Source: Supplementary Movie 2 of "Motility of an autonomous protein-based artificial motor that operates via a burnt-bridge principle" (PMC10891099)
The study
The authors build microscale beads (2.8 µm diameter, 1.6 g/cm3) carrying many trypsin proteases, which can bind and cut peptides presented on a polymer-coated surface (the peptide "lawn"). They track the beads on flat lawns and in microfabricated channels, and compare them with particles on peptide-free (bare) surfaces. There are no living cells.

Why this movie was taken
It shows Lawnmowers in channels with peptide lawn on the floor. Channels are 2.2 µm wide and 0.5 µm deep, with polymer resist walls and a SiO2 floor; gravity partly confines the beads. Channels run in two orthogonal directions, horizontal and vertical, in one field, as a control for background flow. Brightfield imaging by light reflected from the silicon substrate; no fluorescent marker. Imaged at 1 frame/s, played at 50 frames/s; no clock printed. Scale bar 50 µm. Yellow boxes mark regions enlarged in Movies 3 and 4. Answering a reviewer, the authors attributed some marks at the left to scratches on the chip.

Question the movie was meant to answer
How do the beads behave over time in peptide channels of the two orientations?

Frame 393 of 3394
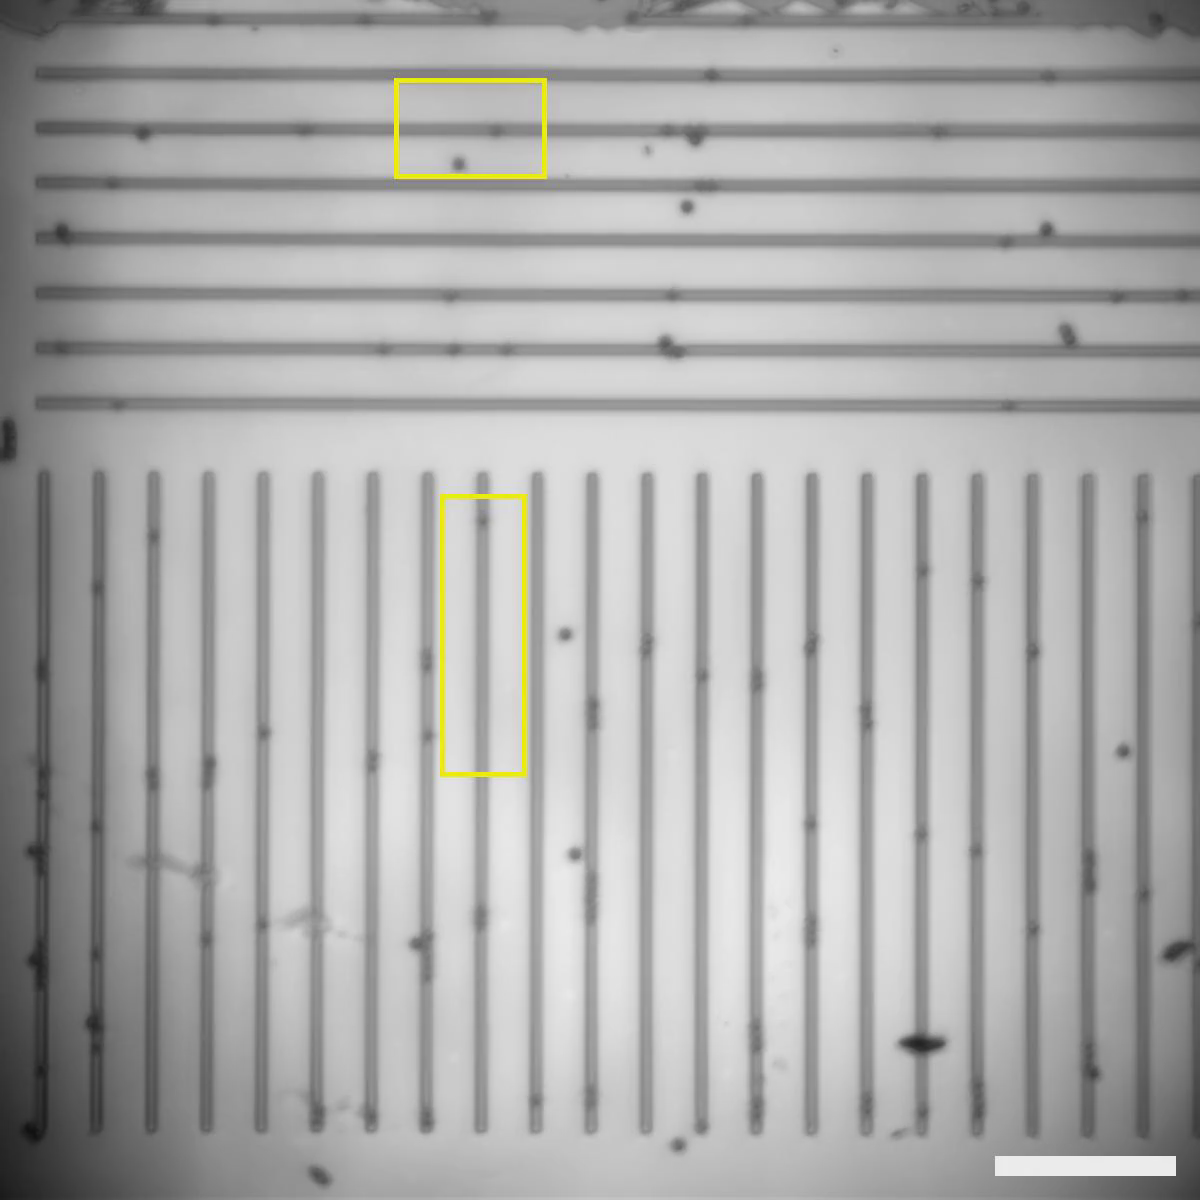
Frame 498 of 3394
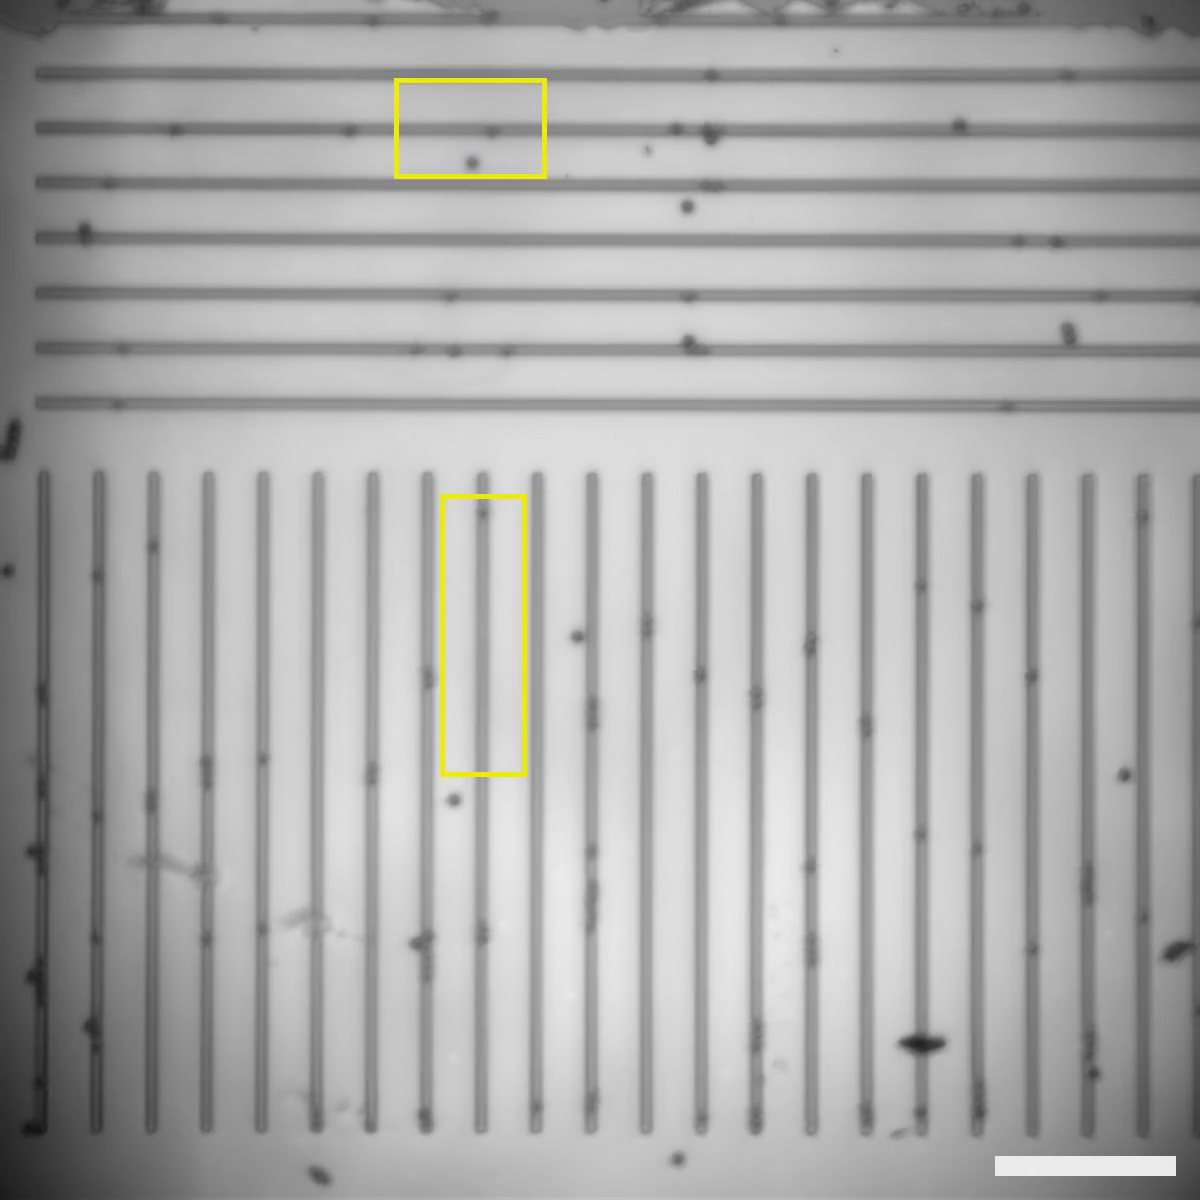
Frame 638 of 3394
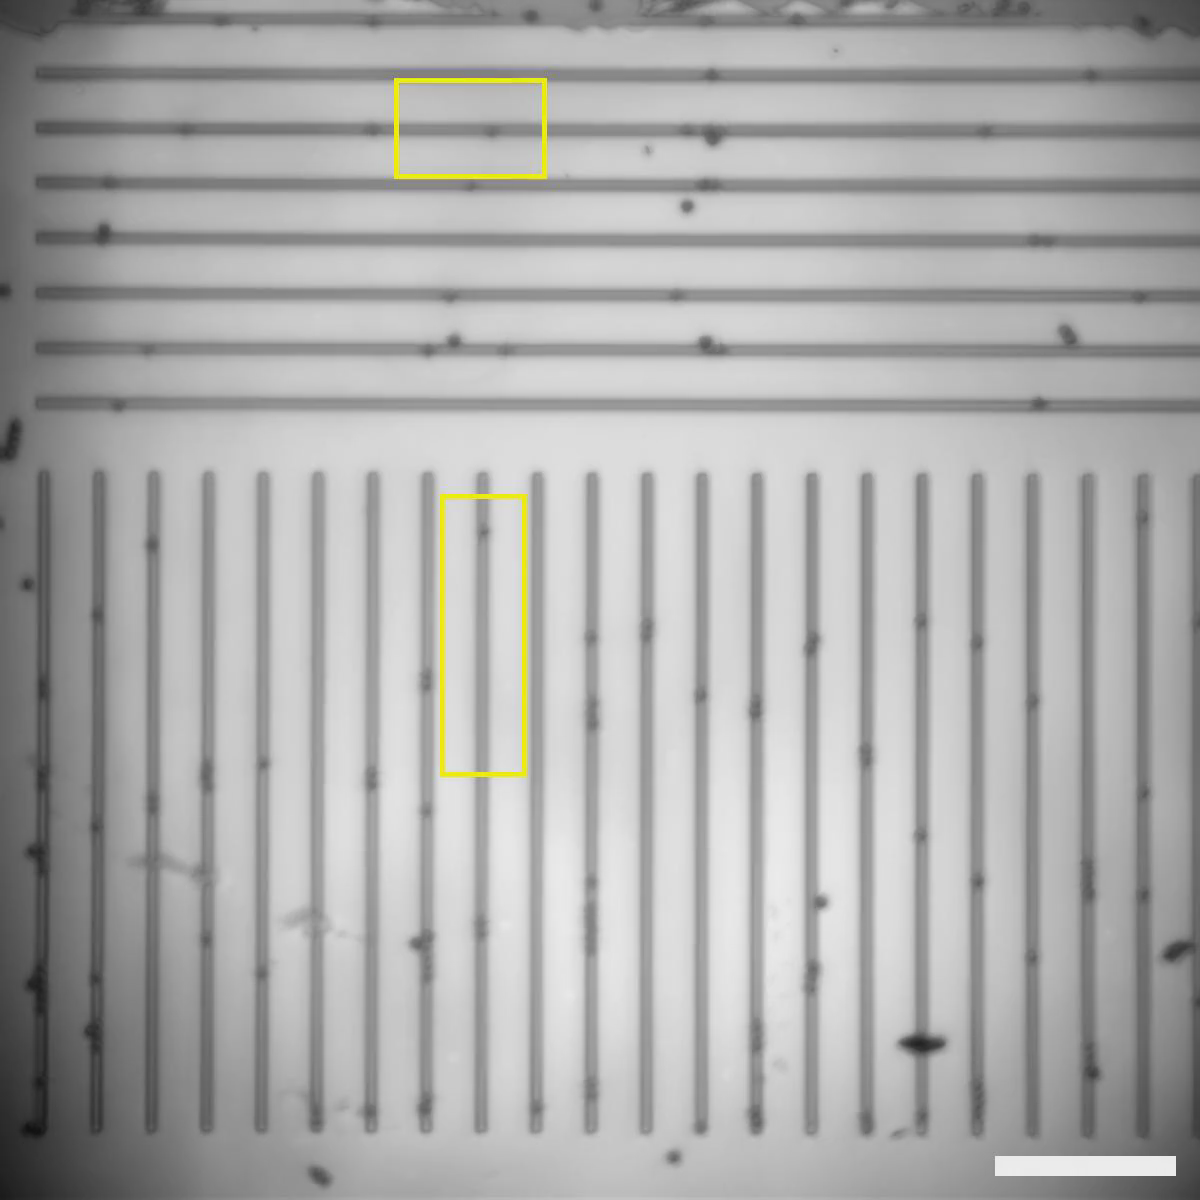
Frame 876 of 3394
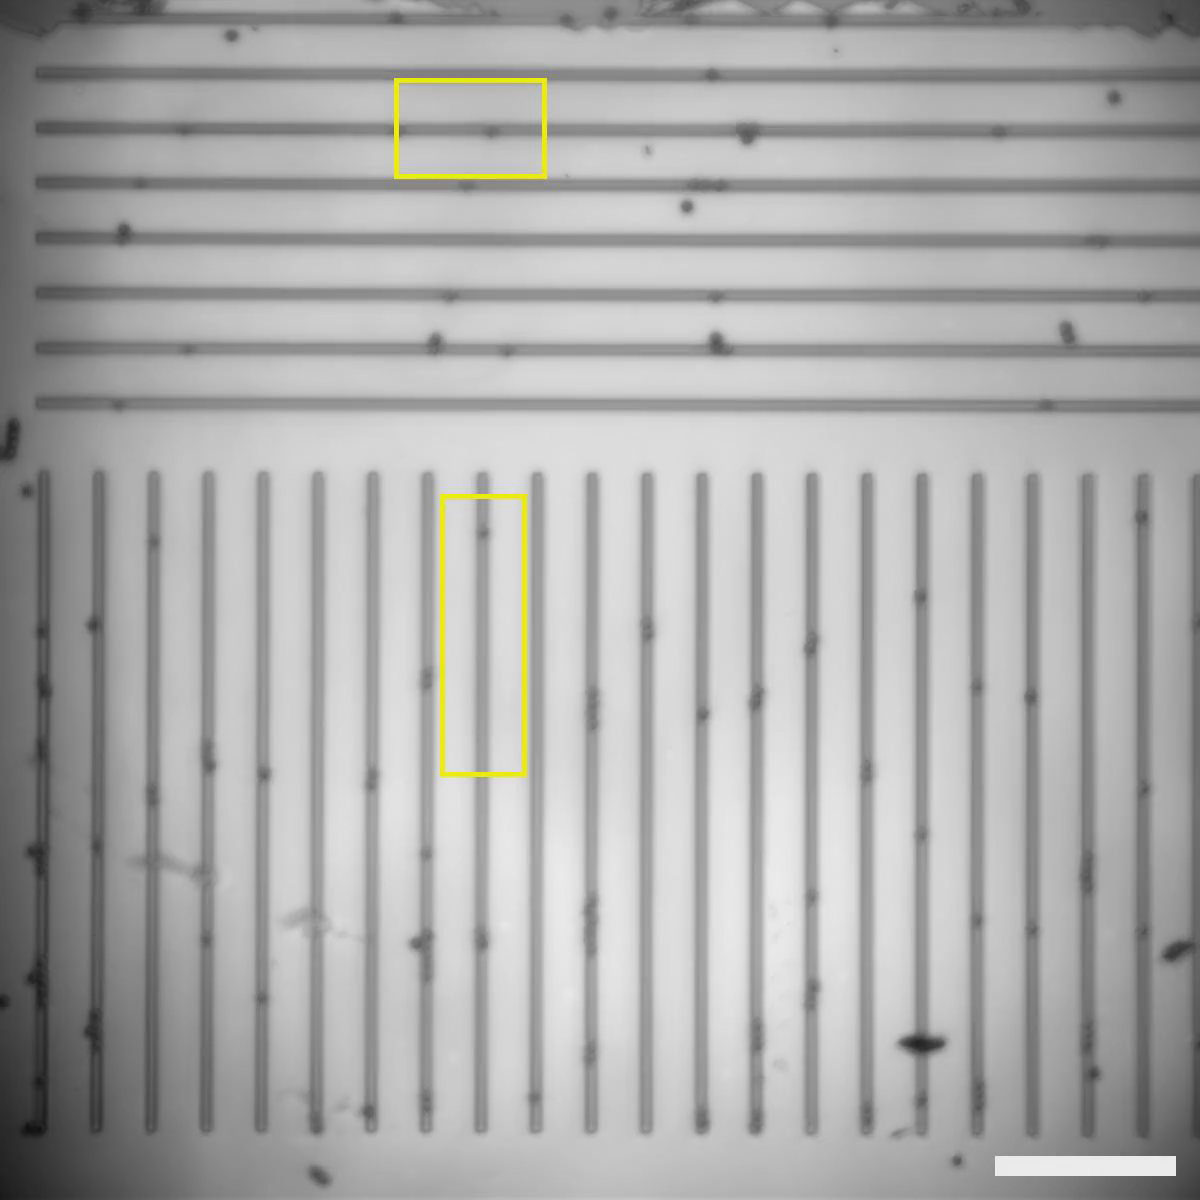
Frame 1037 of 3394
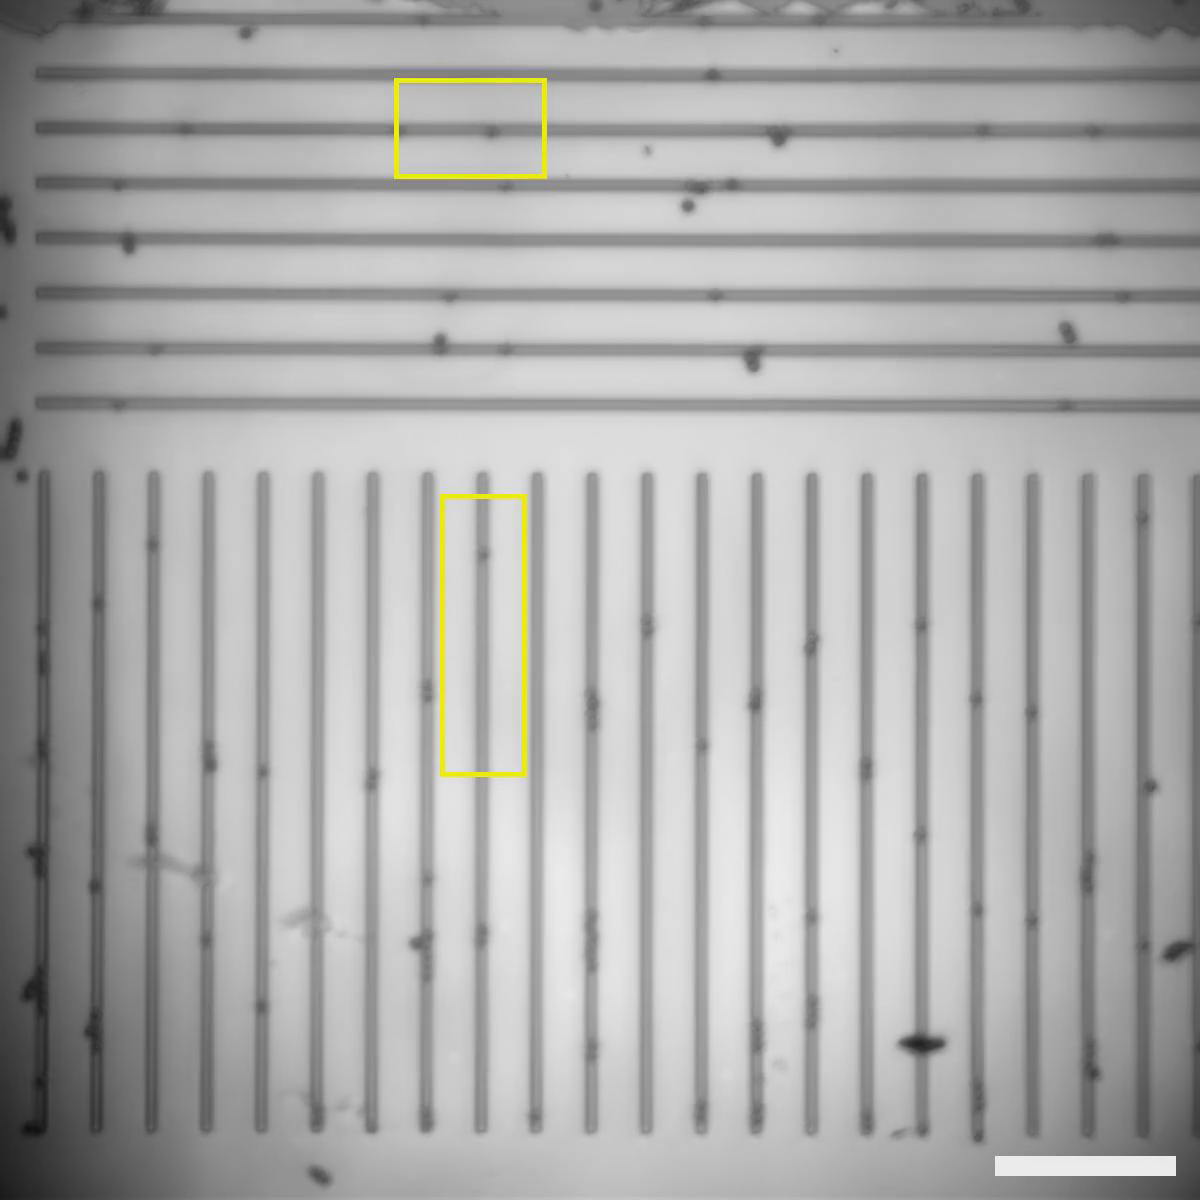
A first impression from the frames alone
The channel geometry may decide whether a bead touches peptide at all, creating lip-riding and floor-docked populations. Frames show an almost two-state mixture: beads that wander like particles in bare channels, and beads locked to about 0.3 µm, with abrupt switches. The stated dimensions offer an unexplored cause. A 2.8 µm sphere resting on both edges of a 2.2 µm slot sags about 0.53 µm, only about 34 nm more than the 0.5 µm depth. Its thermal gravitational height is about 60 nm (my calculation from the stated density). A bead a few percent larger, or a slot about 50 nm narrower, would ride on the lips without reaching the floor, apart from the thickness of the peptide lawn. Mobile beads may therefore be rail-riders with little or no peptide contact, and arrests may mark the moments or places where trypsin reaches the lawn. This would explain bare-like mobility alongside lawn-specific arrest without invoking different enzyme activity.

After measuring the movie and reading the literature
Bead arrest is real; slot geometry untested
Enzyme-coated beads in peptide-lined grooves really do switch between wandering and being locked in place, but a bead on flat peptide does so too, and nothing in these movies measures bead height, so the idea that groove shape decides which beads touch the peptide remains untested and is not needed.

What is not tested comes first. No movie here measures how high a bead sits, so whether a bead rides on the groove's lips or reaches the peptide floor is unknown. Brightness did not change consistently at locking, but that test cannot resolve tens of nanometres.

The behaviour itself is real. These 2.8 um enzyme-coated beads sit in grooves narrower than themselves. Kymographs show beads that wander, stop abruptly and sometimes restart. Local positional spread is clearly bimodal, about 0.15-0.4 um locked and 2-6 um mobile, and none of 1,810 single-bead windows in the bare-channel movie was locked. Drift is negligible. Mobile beads diffuse 17-20% more slowly than beads in bare channels and form nearly one class. Movie 2 carries one frame per 2 s, not 1 s, so its dwells are twice as long as the caption implies.

The geometric idea is a fair calculation: the clearance really is close to zero. But geometry is not needed. On a flat peptide lawn, with no lips, the one switching bead filmed also locks, and the paper counts 55 of 114 beads immotile there. One bead-like object stayed fixed on the resist top throughout and a doublet was parked there for about 1,150 frames; I cannot prove the first is an active bead.

One test went partly against me. I first argued that beads cross their later lock sites many times. Counting separate visits shows that most of those crossings were jitter on arrival. Of 11 single-bead locks, 3 followed 4-8 free visits, but 8 came on the first recorded visit, against 4.9 expected by chance (nominal p = 0.04, post hoc). That leaves room for local spots or fresh lawn to matter, and it does not favour entrapment in already-cleaved areas. One cluster also returned to lock at the same place.

The simplest account is adhesive, many-bond arrest, already reported and plotted in the paper (Figs 1 and 2C, Supplementary Fig. 12) with its mechanism left open. Its cause is inferred, not seen. A related flat-surface case is DNA motors stalled by multivalent virus bridging.

One useful gap remains. The channel control used unmodified beads, so it does not test sticking of enzyme-coated beads to the resist. Trypsin beads in peptide-free channels, with a width series and a height readout, would separate lip sticking, geometry and peptide binding.

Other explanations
1) Slot geometry (lip-riding versus floor-docked) as main cause: about 8%. For: arithmetic holds (sag 0.534 um, threshold slot 2.145 um or bead 2.92 um, thermal height about 61 nm, my calculation); near bare-like mobile D; first-visit excess 8 of 11 is what place-fixed arrest could give; v369 site memory. Against: flat-lawn arrest needs no slot; 3 of 11 beads passed their later lock site freely; 1 bead-like object stayed fixed on top of the resist for 566 of 566 samples (spread 0.10 um) and 1 doublet was parked there for frames ~60-1201, though I cannot prove that the first is an active bead. Gaps of a few to tens of nm are near brush, linker and thermal reach (inference).
2) Sticking of trypsin beads to resist lips or walls: about 15% as main cause. For: the two parked objects; the channel control used UNMODIFIED beads, so this is not controlled. Against: most tracked objects on resist move freely; flat lawns with no resist also give arrest.
3) Local chip defects or lawn patches: about 8%. For: v369, edge-channel object at 516.5/516.6 px twice, first-visit excess. Against: too few different beads passed the same site to test.
4) Drift, splice or tracking artefact: <1%. Channel ends and debris (v808) explain some non-curated arrests.

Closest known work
PMC10891099 (source, opened): same data and the same two-state behaviour in channels and on flat lawns; attributes arrest to polyvalent binding or product entrapment; does not examine clearance over the lips. PMC11273449 (opened in passages): 5 um DNA motors on flat RNA chips stall when virus bridges motor and surface multivalently; same principle of multivalent binding stalling a rolling bead; no channels or slot geometry in the passages read. PMC9228586 and PMC11823613 (abstract only, not opened): burnt-bridge hub model; light-switched DNA motors. Left as new: only an untested geometric hypothesis, plus the 2 s/frame correction. Searches for spheres in narrow grooves found nothing relevant.

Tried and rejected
Withdrawn: the argument from 25-32 free crossings of later lock sites; hysteresis counting shows mostly arrival jitter. Brightness at locking: no consistent change (median ratio 1.04 mass, 1.01 peak; 15 tracks, some merged or contaminated; null 5-95% 0.82-1.17), insensitive to 30-60 nm. Lateral jitter: falls on locking (median 0.109 to 0.039 um) but does not separate lip from floor; mobile lateral SD 0.134 um peptide, 0.158 um bare. Mobile-step kurtosis 3.06 in peptide against 2.96 bare: I did not clearly reproduce the paper's heavy tails at 12 s lag. First D estimate discarded: link gate too small, frame time wrong. Image matching to Movies 3/4 failed; trajectory matching used. First resist-top tracking hid stationary beads; redone, output partly cut off. The immotile Movie 1 bead was not tracked by the final script and rests on images. The first locked total (about 9,100 samples) includes debris and is not used. Sharing of lock sites by unrelated beads: too few passages.

